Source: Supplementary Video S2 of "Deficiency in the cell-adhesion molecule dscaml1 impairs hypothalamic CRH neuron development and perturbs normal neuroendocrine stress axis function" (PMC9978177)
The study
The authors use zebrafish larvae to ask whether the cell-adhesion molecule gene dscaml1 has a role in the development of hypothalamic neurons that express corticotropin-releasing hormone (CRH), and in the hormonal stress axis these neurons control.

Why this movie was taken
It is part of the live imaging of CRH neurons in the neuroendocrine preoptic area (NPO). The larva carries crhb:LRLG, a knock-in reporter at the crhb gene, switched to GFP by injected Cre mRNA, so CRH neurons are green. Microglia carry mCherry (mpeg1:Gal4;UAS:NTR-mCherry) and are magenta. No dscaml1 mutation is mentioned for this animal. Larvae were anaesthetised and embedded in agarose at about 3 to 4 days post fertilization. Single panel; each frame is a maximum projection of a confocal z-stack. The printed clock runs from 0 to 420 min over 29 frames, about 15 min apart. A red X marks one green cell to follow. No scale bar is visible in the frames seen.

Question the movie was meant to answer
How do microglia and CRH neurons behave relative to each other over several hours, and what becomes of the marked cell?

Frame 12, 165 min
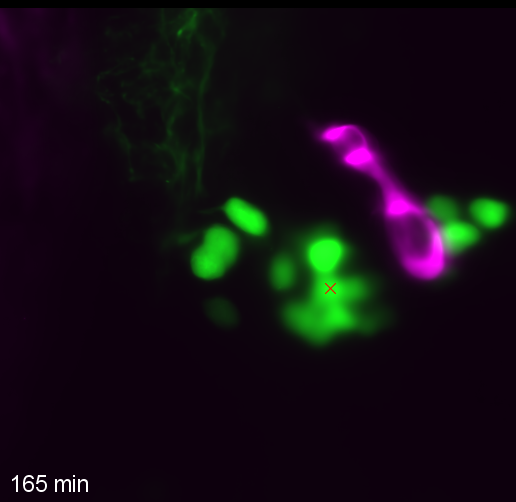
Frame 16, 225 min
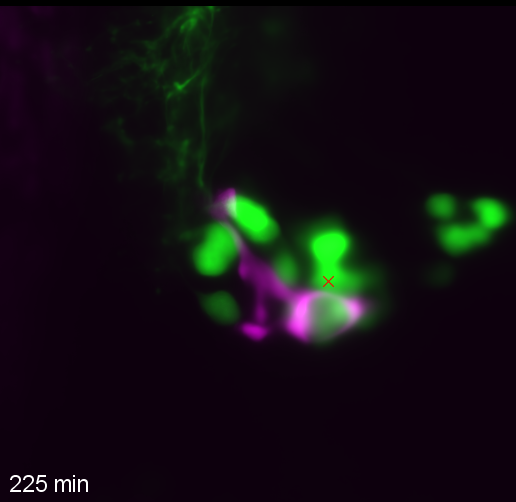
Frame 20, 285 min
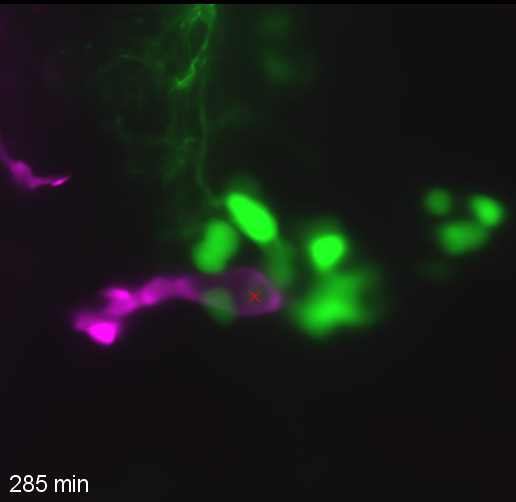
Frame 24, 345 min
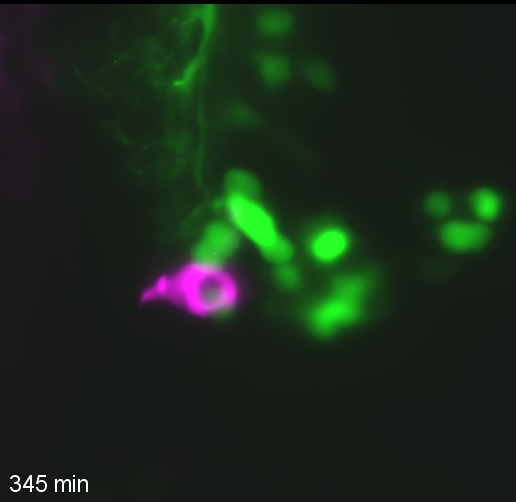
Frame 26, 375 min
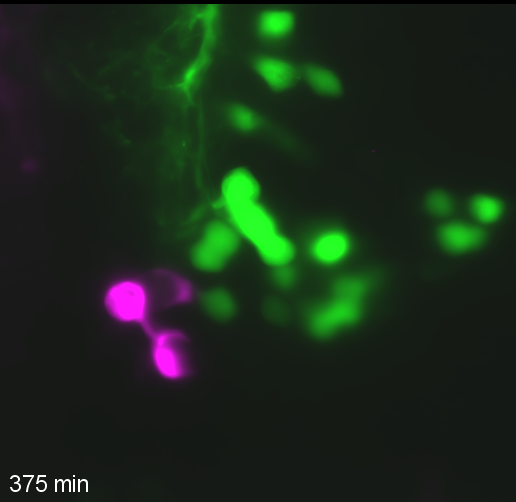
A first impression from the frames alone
A pre-existing large compartment sits at the contact face before the neuron disappears. Seen: at 240 and 255 min the round, largely GFP-free compartment is at the end of the microglia facing the marked neuron, with its rim against the cluster, while thin branches point away. At 270 min the cell surges over the neuron, and at 285 min a thin-rimmed compartment at the same end carries the mark. Known: zebrafish microglial phagosomes fuse with one digestive compartment. Inference: the microglia may bring its digestive compartment to the contact before eating, which would shorten transfer and explain the fast GFP loss. The final capture is made by the body, not a branch tip.

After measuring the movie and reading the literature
A vacuole lies beside a neuron before engulfment
In one filmed event, a brain immune cell's large empty sac lay beside a neuron for two frames before the cell ate it, but it faced the neuron just as closely afterwards, and at the moment of capture a separate fold of the cell covered the neuron, so the movie does not show that the sac was brought there on purpose.

What cannot be tested comes first: nothing in this movie labels lysosome, phagosome or nucleus, there is one scored engulfment, and Video1 has unlabelled microglia. Whether a digestive compartment is brought to the meal cannot be proved here, and the position test that could be run shows no sign of it.

The sight itself is real. At 240 and 255 min a round, nearly GFP-free hollow sits at the end of the microglia facing the marked neuron, 18 and 8 degrees off axis, with a thin rim against the green cluster and branches pointing away. Hollows of similar size exist from at least 135 min; that they are one compartment is inferred.

Its meaning is weaker. In 9 of 9 scored frames before 225 min the hollow was 69 to 178 degrees off the mark, even during a close pass at 60 min. Against random points of the same cell body, its facing at 225 to 255 min is unremarkable (ranks 0.11 to 0.32), and it is as strong at 285 to 315 min, after the neuron was eaten (0.13 to 0.20). It had come to the neuron's side when the body crossed the cluster with the hollow at the rear.

Results that went against my reading: the hollow has no proven fixed place opposite the branches (11 of 18 frames, near chance), and it does not simply trail. It lay toward the next movement in 7 of 13 large moves, including the surge onto the neuron. Active placement is therefore unlikely but not excluded, about 12%.

At 270 min the hollow was not the surface over the neuron. It lay below the mark, 61 degrees off axis. Over the mark is a cup-like fold of bright cytoplasm, two arms around a dimmer centre, with a thick saturated floor between neuron and hollow. A new phagosome seems to form at the body beside the old vacuole, so the reader's remark that the body makes the capture fits. A 15-min interval could hide an earlier step.

At 285 min one elongated hollow shows no internal wall, and a weak GFP remnant fills only its distal part. Fusion with the old vacuole or replacement by a new phagosome are both open, and the hollow before capture could be the nucleus (about 15%).

The paper prints these three frames in Fig 5I-J' and reports a remnant in a large vacuole, without discussing its earlier position. Moller et al. already describe engulfment directly at the soma in about 30% of events, with lysosomes mostly in the soma. Body engulfment beside a vacuole that happened to lie there is about 60% likely; little is left as new.

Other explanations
1. The microglia actively brings its digestive compartment to the contact. For: 2 frames of facing before capture (3 with 225 min, at 34 degrees), compartment leading the 255-270 min surge at 2 degrees, a single hollow with the remnant afterwards. Against: ranks 0.11-0.32 against random body points, similar during retreat; no general closeness to GFP cells (mean rank 0.42 over 18 frames, 0.59 before 225 min); displaced from the mark at the bite. Moller et al. find lysosomes mostly in the soma and centrosome position mostly random in soma events. About 12%.
2. The compartment is the nucleus. For: large round hollow with intermediate mCherry, in the body; nothing labels the nucleus. Against: several similar hollows in frames 2, 3 and 22; it changes shape; a GFP remnant lies within a similar outline at 285 min. About 15%.
3. Adjacency by chance or depth projection alone. The published optical section at 255 min also shows them adjacent, so pure projection is unlikely; chance in a cell roaming the cluster is not excluded and overlaps the best explanation. About 13% separately.
Separate question, what holds the corpse at 285 min: the old vacuole after fusion (about 45%), a new phagosome with the old vacuole moved away (about 35%), or undecidable. Not settled by these frames.

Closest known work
Nearest: PMC9674339 (Moller 2022, passages read). Same: zebrafish microglia around 3-4 dpf; about 30% of engulfments are non-branch-mediated, with phagosomes formed directly at the soma; lysosomes stay mostly in the soma. Differs: optic tectum, labelled organelles, fast imaging; the passages read do not score a large vacuole relative to the target. What is left as new: only the side-by-side position of vacuole and neuron in 1 event.
PMC13250125 (Villani 2026, passages read): engulfed material gathers in one enlarged perinuclear gastrosome, citing Villani 2019 (not opened). Same: one large compartment. Differs: human microglia placed in fish.
PMC13125305 (cathepsin B, passages read): vacuoles and acidification in zebrafish microglia; no contact position in the passages.
PMC11452621 (NPC1 and gastrosome): tried, not in the open collection.

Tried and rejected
My first draft said the compartment lies opposite the branches in 17 of 18 frames (at least 122 degrees). That measure took the tip as the point farthest from the compartment, so it was nearly built in; with an independent tip it is 11 of 18 and near chance. The claim was dropped. A simple 'trailing' rule was narrowed: 8 of 11 for the preceding move, but 4 of 13 for the next move. Automatic blob detection failed in bright and dim frames, so 18 centres were placed by hand. GFP at a fixed point was confounded by neuron shifts and scaling. Control points in a check fell between cells and were not used. Searches 16, 17, 20, 21, 22, 28 and 30 listed no paper scoring vacuole position at the contact; this is limited to titles and abstracts.

